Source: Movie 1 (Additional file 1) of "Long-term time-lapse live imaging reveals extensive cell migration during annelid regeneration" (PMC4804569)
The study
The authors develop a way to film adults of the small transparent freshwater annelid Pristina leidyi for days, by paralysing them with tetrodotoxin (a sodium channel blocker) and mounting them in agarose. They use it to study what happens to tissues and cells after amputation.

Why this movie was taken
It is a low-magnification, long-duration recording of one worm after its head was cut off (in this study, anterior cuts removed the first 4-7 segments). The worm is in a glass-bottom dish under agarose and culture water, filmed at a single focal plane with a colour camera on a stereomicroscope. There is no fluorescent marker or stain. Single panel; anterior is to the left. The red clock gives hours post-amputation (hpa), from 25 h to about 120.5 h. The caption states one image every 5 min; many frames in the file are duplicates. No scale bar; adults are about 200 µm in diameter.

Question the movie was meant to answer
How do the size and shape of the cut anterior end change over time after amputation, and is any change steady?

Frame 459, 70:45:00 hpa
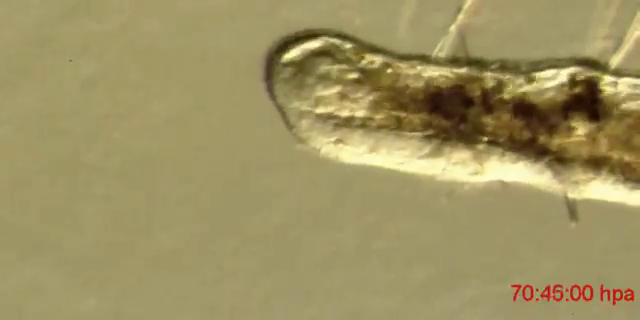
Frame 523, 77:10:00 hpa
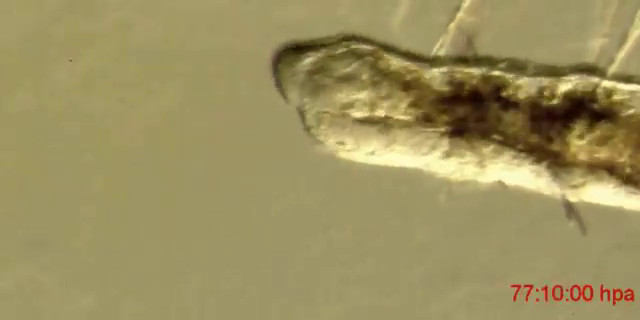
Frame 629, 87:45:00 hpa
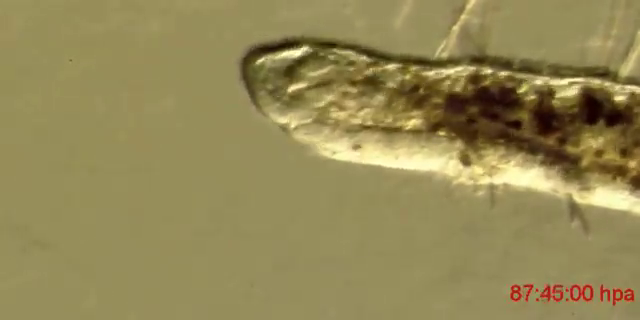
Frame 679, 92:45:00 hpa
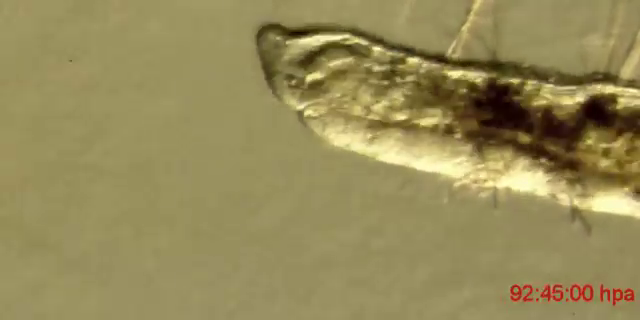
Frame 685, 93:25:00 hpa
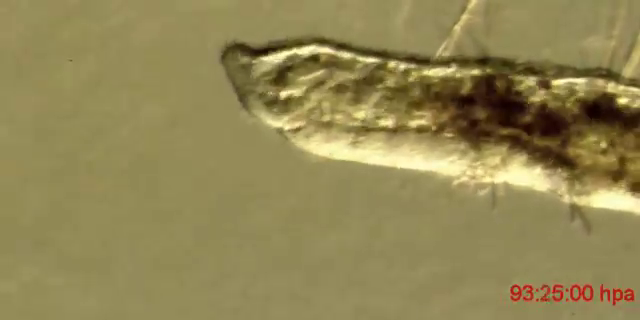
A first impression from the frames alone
The proboscis site inflates and deflates repeatedly before it becomes a lasting process. Seen: the lobe flattens or points briefly at about 73 h and 77:10, a clear knob appears at 84:25-85:00, is gone by 87:45, returns repeatedly from 89 to 92 h, and sits on a neck from about 97 h. It recurs at the same place and changes faster than cell division could manage. Inference: a locally soft wall is marked out early and coelomic pressure pushes it out, so hydraulic stretching may precede or help growth of the proboscis.

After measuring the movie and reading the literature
New worm head pinches out its future snout
While a beheaded worm regrows its head, the spot that becomes its snout briefly pops up as a knob and flattens again within minutes, and in a sharper film of a second worm the fluid space seen in the new head is smaller, not larger, each time a tall knob appears.

Three limits come first. Each movie shows one plane, so cavity volume is unknown. The available frames are about 12 min apart, so event duration is unresolved. Nothing here measures muscle or pressure. The claim is therefore about shape, in two worms.

When Pristina regrows its head, the front lobe (prostomium) ends as a long proboscis. The first reader saw its site pop out as a knob and vanish several times before a lasting process formed, and proposed inflation of a soft patch.

The popping is real. In Movie 1 the lobe is smooth at frames 593, 597, 603 and 645 and has a knob at 595, 601, 641-643, 653-657 and 663. The notch behind the tip is about 1-2.5 px at rest, 6 px at 84-85 h and 8-10 px at 89-91 h; after about 95 h it stays. Drift and repeated frames do not explain it. The frames at 77 and 79 h are whole-lobe retractions, and 73 h has no notch.

Movie 3, a second worm in sharper optics, has 10 tall knobs in 85 sampled frames between about 82 and 99 h. In all 10 the clear space between wall and brain is smaller than in an adjacent rounded frame, at 0.20-0.58 of its area, and 10 knob frames do not overlap 15 rounded frames. These traces are approximate and unblinded. Three intermediate knobs fit less well, and one of them, 2929, keeps a large cavity that runs into the knob. In Movie 1 the cavity cannot be seen; the outline mostly changes by -2.3 to +0.8% in knob events, but by -4.7% at 601.

Inflation is therefore not supported: in the worm where it can be seen, the rounded lobe is usually the fuller state and the tall knob the narrowed one. Pressure was not measured, so a squeeze that briefly raises it remains possible.

The cause is open. Muscle contraction would fit the speed, but the paper reports total paralysis. It also notes that gut and vessel muscle keep working and that some sodium channels may be insensitive to the toxin. Body roll or focus may exaggerate the loss of cavity.

The passages read and Figs 1 and 3 do not report the knob; their stills and smoothed hourly curve could not show it. The nearest opened work is on Hydra, where contractions repeatedly deform the future head site. What is left as new is modest: a recurrent knob at the proboscis site in two annelids, linked in one to a smaller visible cavity. Any role in growth is untested. The original 2-min z-stacks could settle volume and timing.

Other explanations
1. Inflation of a soft patch by raised coelomic pressure (first reader). For: in frame 2929 a lumen reaches into the knob, and rounded frames have a small lumen at the corner; pressure itself was not measured, and squeezing elsewhere could raise it. Against: 10 of 10 tall knobs have a smaller visible cavity, the tall knobs show no clear lumen in plane, and the Movie 1 outline does not grow. About 10%.
2. Roll or change of plane, which would hide the lumen. For: single plane; some frames are defocused or displaced. Against: the outline changes, while brain and mouth fold look similar in the better frames, and a knob occurs in a second worm with other optics. Not excluded as a contributor to the apparent cavity loss. About 10% as main cause.
3. Gut peristalsis or vessel activity moving coelomic fluid, with no head muscle involved. Allowed by the paper; not tested. About 20%.
4. Passive fluid loss through mouth or leak. No discharge noticed; not tested. About 10%.
5. Whole-lobe retraction. Fits 2 Movie 1 events (523, 545) and partly 601, but not 595 or 641, where the tip moves forward.
6. Growth. Rejected for single events, which reverse within one or two sampled frames; fits the lasting process after about 95 h.

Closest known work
PMC11925399 (opened, selected passages): nearest. Regenerating Hydra; transient actomyosin contractions repeatedly deform the future head site. Same: brief, recurrent, reversible deformation at the site of a later structure in a fluid-filled regenerate. Differs: cnidarian, stretching and rupture with labelled cells.
PMC8664257 (opened, selected passages): Hydra inflation-deflation cycles; stretching during inflation, not deflation, tracks Wnt3. Differs: osmotic and whole-spheroid.
PMC13089338 (abstract only): muscular hydraulics in Nematostella morphogenesis. PMC11261639 (abstract only): pressure from muscle in annelid hydrostatic skeletons. PMC4657251 (abstract only): muscle redevelopment in annelid regeneration, by staining and confocal imaging.
Left as new: the recurrent knob at the proboscis site in two Pristina worms and, in one, its link with a smaller visible cavity. Seven searches found no report; closed literature was not searched.

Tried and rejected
Repeated frames: none (first attempt ran out of memory). Stage drift: small, slow steps. Knob depth against head area in Movie 1: no relation. Events at 73, 77 and 79 h as early knobs: rejected. Movie 4 as an independent test: tip obscured. Movie 2: tail. The earlier cavity comparison used only 4 of the knob frames; it was extended on review to all 10 tall ones plus 3 intermediate ones. That held for the tall knobs but exposed 2929 as an exception.

